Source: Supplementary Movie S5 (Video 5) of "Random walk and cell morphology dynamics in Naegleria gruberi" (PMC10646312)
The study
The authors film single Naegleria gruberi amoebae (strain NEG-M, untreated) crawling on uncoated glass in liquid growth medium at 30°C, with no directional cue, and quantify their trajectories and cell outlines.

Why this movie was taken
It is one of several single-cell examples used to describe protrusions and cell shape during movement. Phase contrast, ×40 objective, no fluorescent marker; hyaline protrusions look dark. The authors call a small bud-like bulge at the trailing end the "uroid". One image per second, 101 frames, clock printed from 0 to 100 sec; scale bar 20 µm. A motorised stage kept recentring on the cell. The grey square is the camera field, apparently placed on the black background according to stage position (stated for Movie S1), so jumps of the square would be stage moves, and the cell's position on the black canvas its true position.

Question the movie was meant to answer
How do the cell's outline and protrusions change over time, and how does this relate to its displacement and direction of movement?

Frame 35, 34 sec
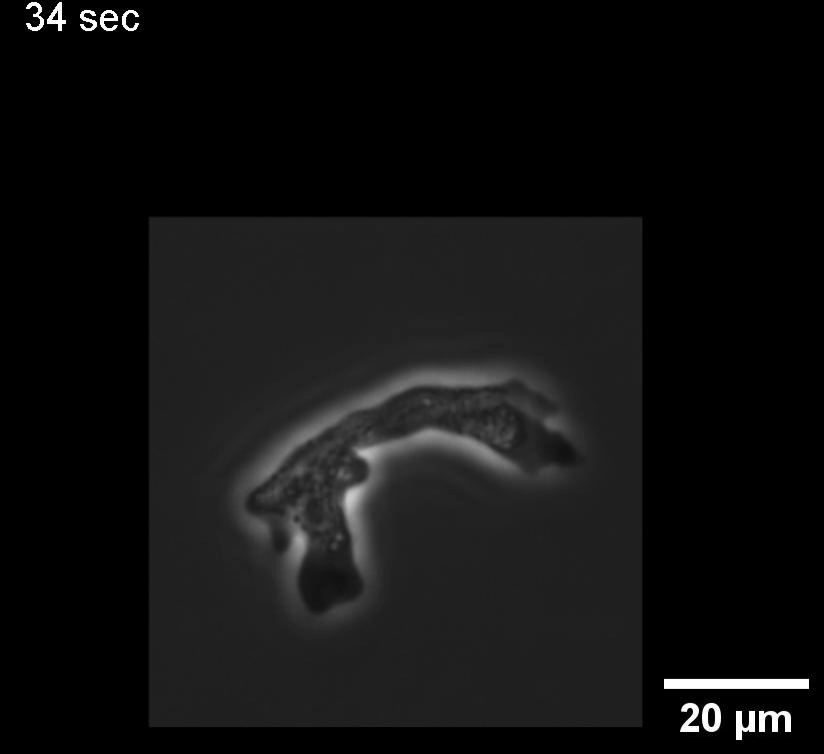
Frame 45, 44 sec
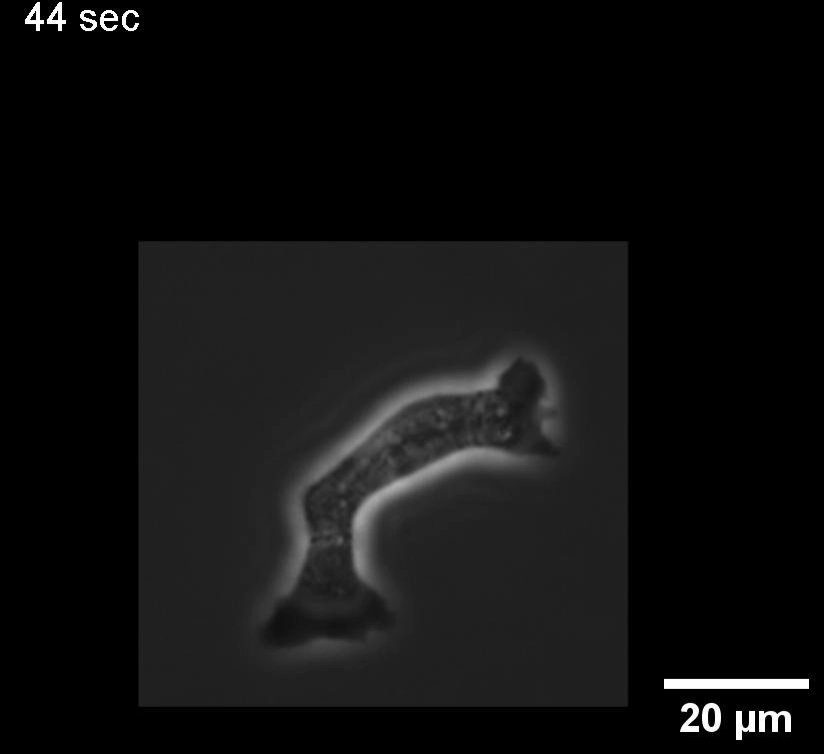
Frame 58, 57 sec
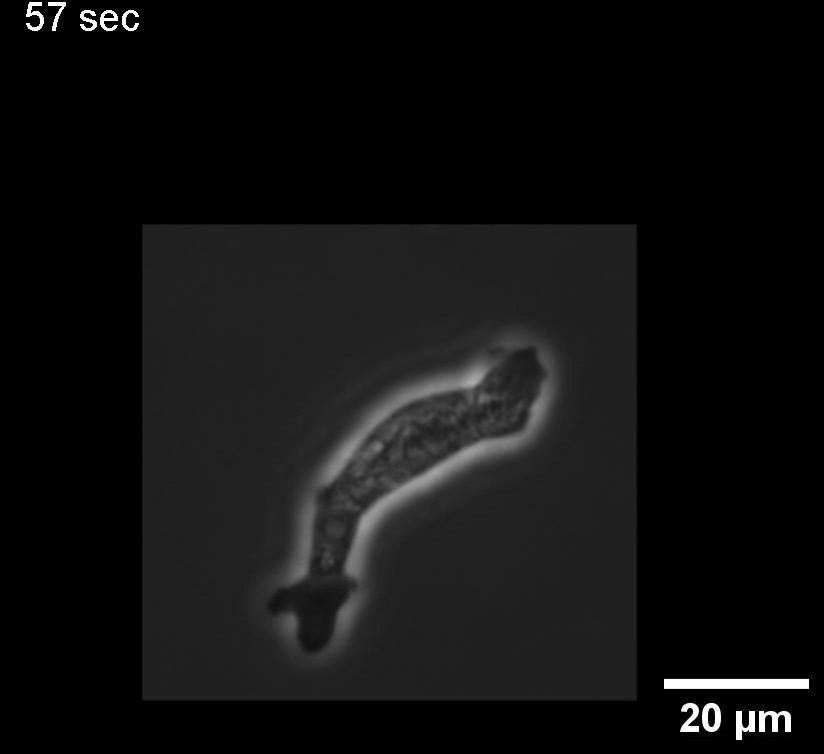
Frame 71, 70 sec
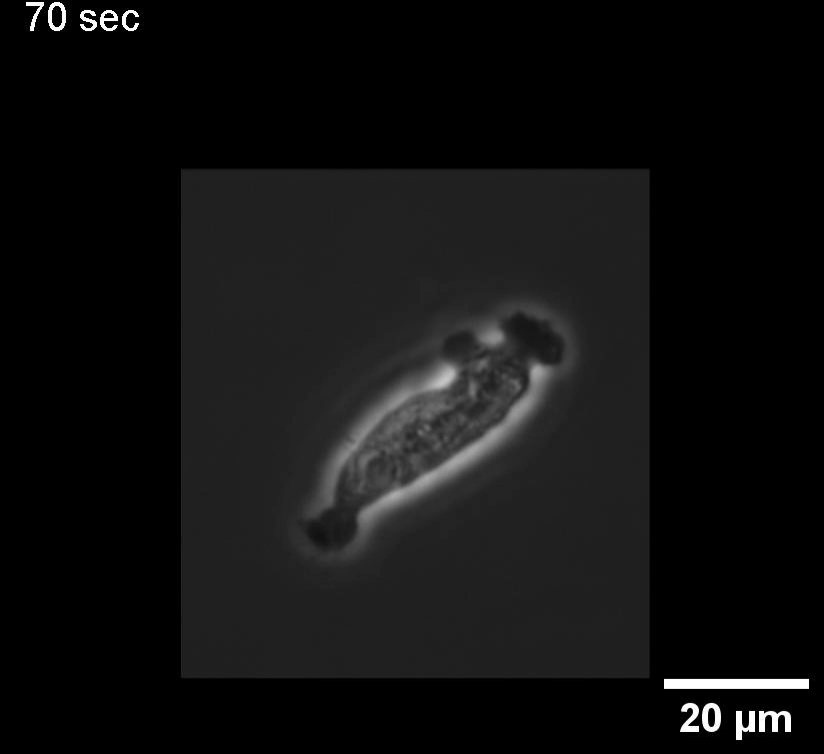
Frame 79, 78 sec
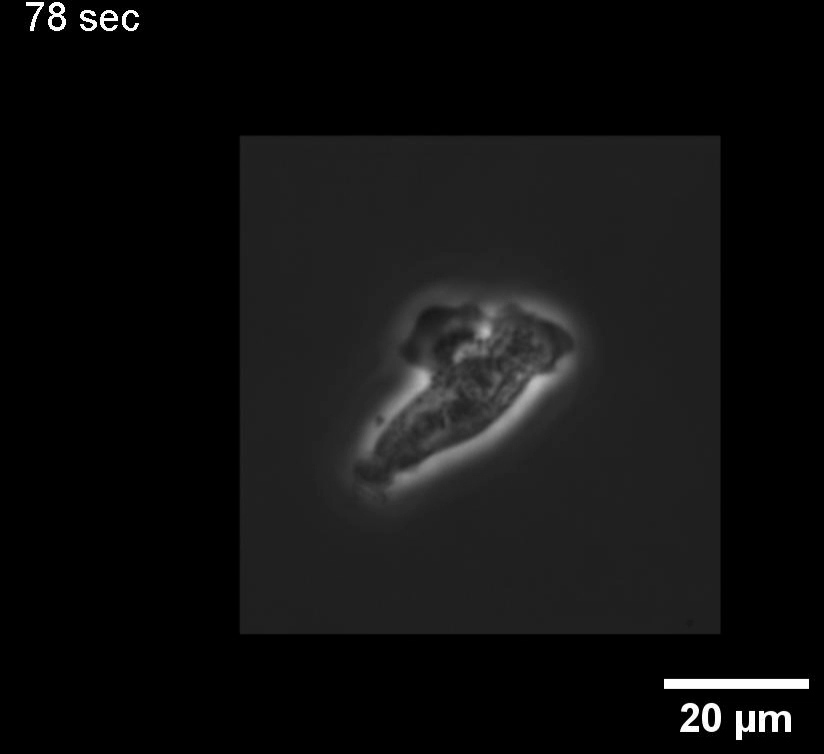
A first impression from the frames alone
Polarity reversal in a fixed order: old front fails, new front appears, then the old front retracts fast. Seen: the lamella starts to collapse after 48 sec and its end draws in slowly from about 59 sec. A hyaline bud appears at the far end by 63-64 sec. Only after about 66 sec does the old front retract fast, near 2 µm per second by the earlier measurements, as the new front stops extending. This argues against the simplest scheme, in which a new front triggers collapse of the old one. Inference: loss of protrusion may release pressure or tension that permits a front about 50 µm away, and fast retraction may need a later step such as adhesion release. Reversal is not new in amoebae; the ordering and the delay are the interesting part. There is only one event here.

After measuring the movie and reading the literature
Two-ended amoeba resolves its tug-of-war late
In one film, a stretched Naegleria amoeba keeps two competing ends for about 25 seconds and then pulls one in fast, but the rival end had already budded once while the first front was still growing, so the claimed order "old front fails, then new front appears" does not hold.

Tests that could not be run come first: order across many reversals, and any measure of tension, pressure, adhesion or actin. Everything below rests on one event in one cell, and 0 of 5 other movies reproduce the full claimed order.

The film shows a Naegleria amoeba stretched between two ends. The first reader proposed a fixed order: the broad front fails, a new front then appears about 50 µm away, and only then does the old front retract quickly. I tracked both tips.

The later half holds. The lamella advances at 0.80 µm/s until 45 s, is nearly still until 54 s, and draws in at about 0.55 µm/s from 57 to 62 s. A hyaline bud starts at the far end at 62-63 s and extends at 1.14 µm/s while the lower end nearly pauses. At 66 s the rival tip stops and the old front retracts at 2.04 µm/s.

The earlier half does not hold. At 40-43 s the far end had already produced a round hyaline bud at about 1 µm/s while the lamella was still advancing and widening. It filled with granular cytoplasm, crept outward by 2 µm and then held until the second bud grew from the same lobe. A new front before any loss at the old one is what the reader listed as refuting the claim. The authors' plot of this sequence places the turn of the centroid at about 45 s, and the stage drifts back from about frame 46.

Some measurements cut the other way. Slow lamella loss does precede the second bud, so a permissive effect on that bud stays open. The lamella put out a fresh lobe at 56-58 s. In movie 4, the only comparable reversal, the ends change over within about 1-2 s, which shows neither a long delay nor a long contest. Movies 1 and 3 have a rival front already present when the losing arm goes; movie 2 is too branched and movie 6 shows no reversal.

The best reading is late resolution between two persistent ends; competition and stretch coupling are inferred. The source paper describes the dumbbell, the 40 s stall and the conversion of one end to a uroid, and names this movie, but not the order within it. Competing neutrophil fronts are known to stall under stretch and commit late to retraction (PMC10150694). What remains new is the timing of one case, so I score it low.

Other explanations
1) First reader's scheme: loss of the old front releases pressure or tension and permits a front about 50 µm away (about 15%). For: the second bud follows lamella shrinkage. Against: the first bud at 40-43 s precedes any loss, which meets the reader's own refutation test. In movie 4 a new left hyaline bud is visible by frame 24 while the right front is still broad; but the right tip starts back at 22-23 s, so a lead of up to 1 s by the failing end cannot be excluded.

2) New front triggers collapse of the old one (about 12%). For: first bud at 40-43 s then stall at 45 s; second bud at 62-66 s then fast retraction at 66 s. Against: the slow loss at 54-62 s has no fresh bud, and the lower end nearly pauses while the second bud grows (0.15 µm/s at 62-66 s). One event.

3) Independent protrusion lifetimes at each end, coincidence (about 5%): cannot be tested with one event; the paper gives lifetimes of 15-50 s.

4) Artefact of stage re-placement or segmentation (about 3%): the buds and retraction are seen directly in checks, and the two ends move differently at the same time.

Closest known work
PMC10150694 (opened by passages), nearest: HL60 neutrophil-like cells with two competing fronts at a fork. Both fronts weaken as the cell stretches; the losing front slows, stalls and starts retracting about 90% of the way through, then commits to retraction (ROCK limits its sensitivity to receptor inputs). Same: late decision, stall under stretch, separate retraction. Differs: imposed channel, animal cell, reporters and many events. Left as new here: only the second-by-second timing of one spontaneous case in Naegleria.

PMC10646312 (source, opened): same cell; dumbbell, stall, conversion of one end to uroid; no finer ordering.

PMC13598255 (opened by passages): Naegleria can turn round in microchannels, affecting persistence; no ordering of the two ends in those passages.

PMC4900667 (abstract only): membrane tension as long-range inhibitor of secondary fronts in neutrophils, the general form of the reader's inference.

PMC10553818 (abstract only): local negative feedback of Rac at the leading edge.

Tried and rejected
Whole-cell segmentation failed on halo and granules and was replaced by tip tracking plus local hyaline area. Automatic left-tip and hyaline values in movie 4 are contaminated and not used; only the right tip is used, and it has a one-second jump of 4 µm at 22-23 s that may include loss of a thin spike. Polar tip search at the upper end is usable only to about 58 s. A fixed order across movies was sought and not found. Stage-shift artefact considered and judged unlikely.

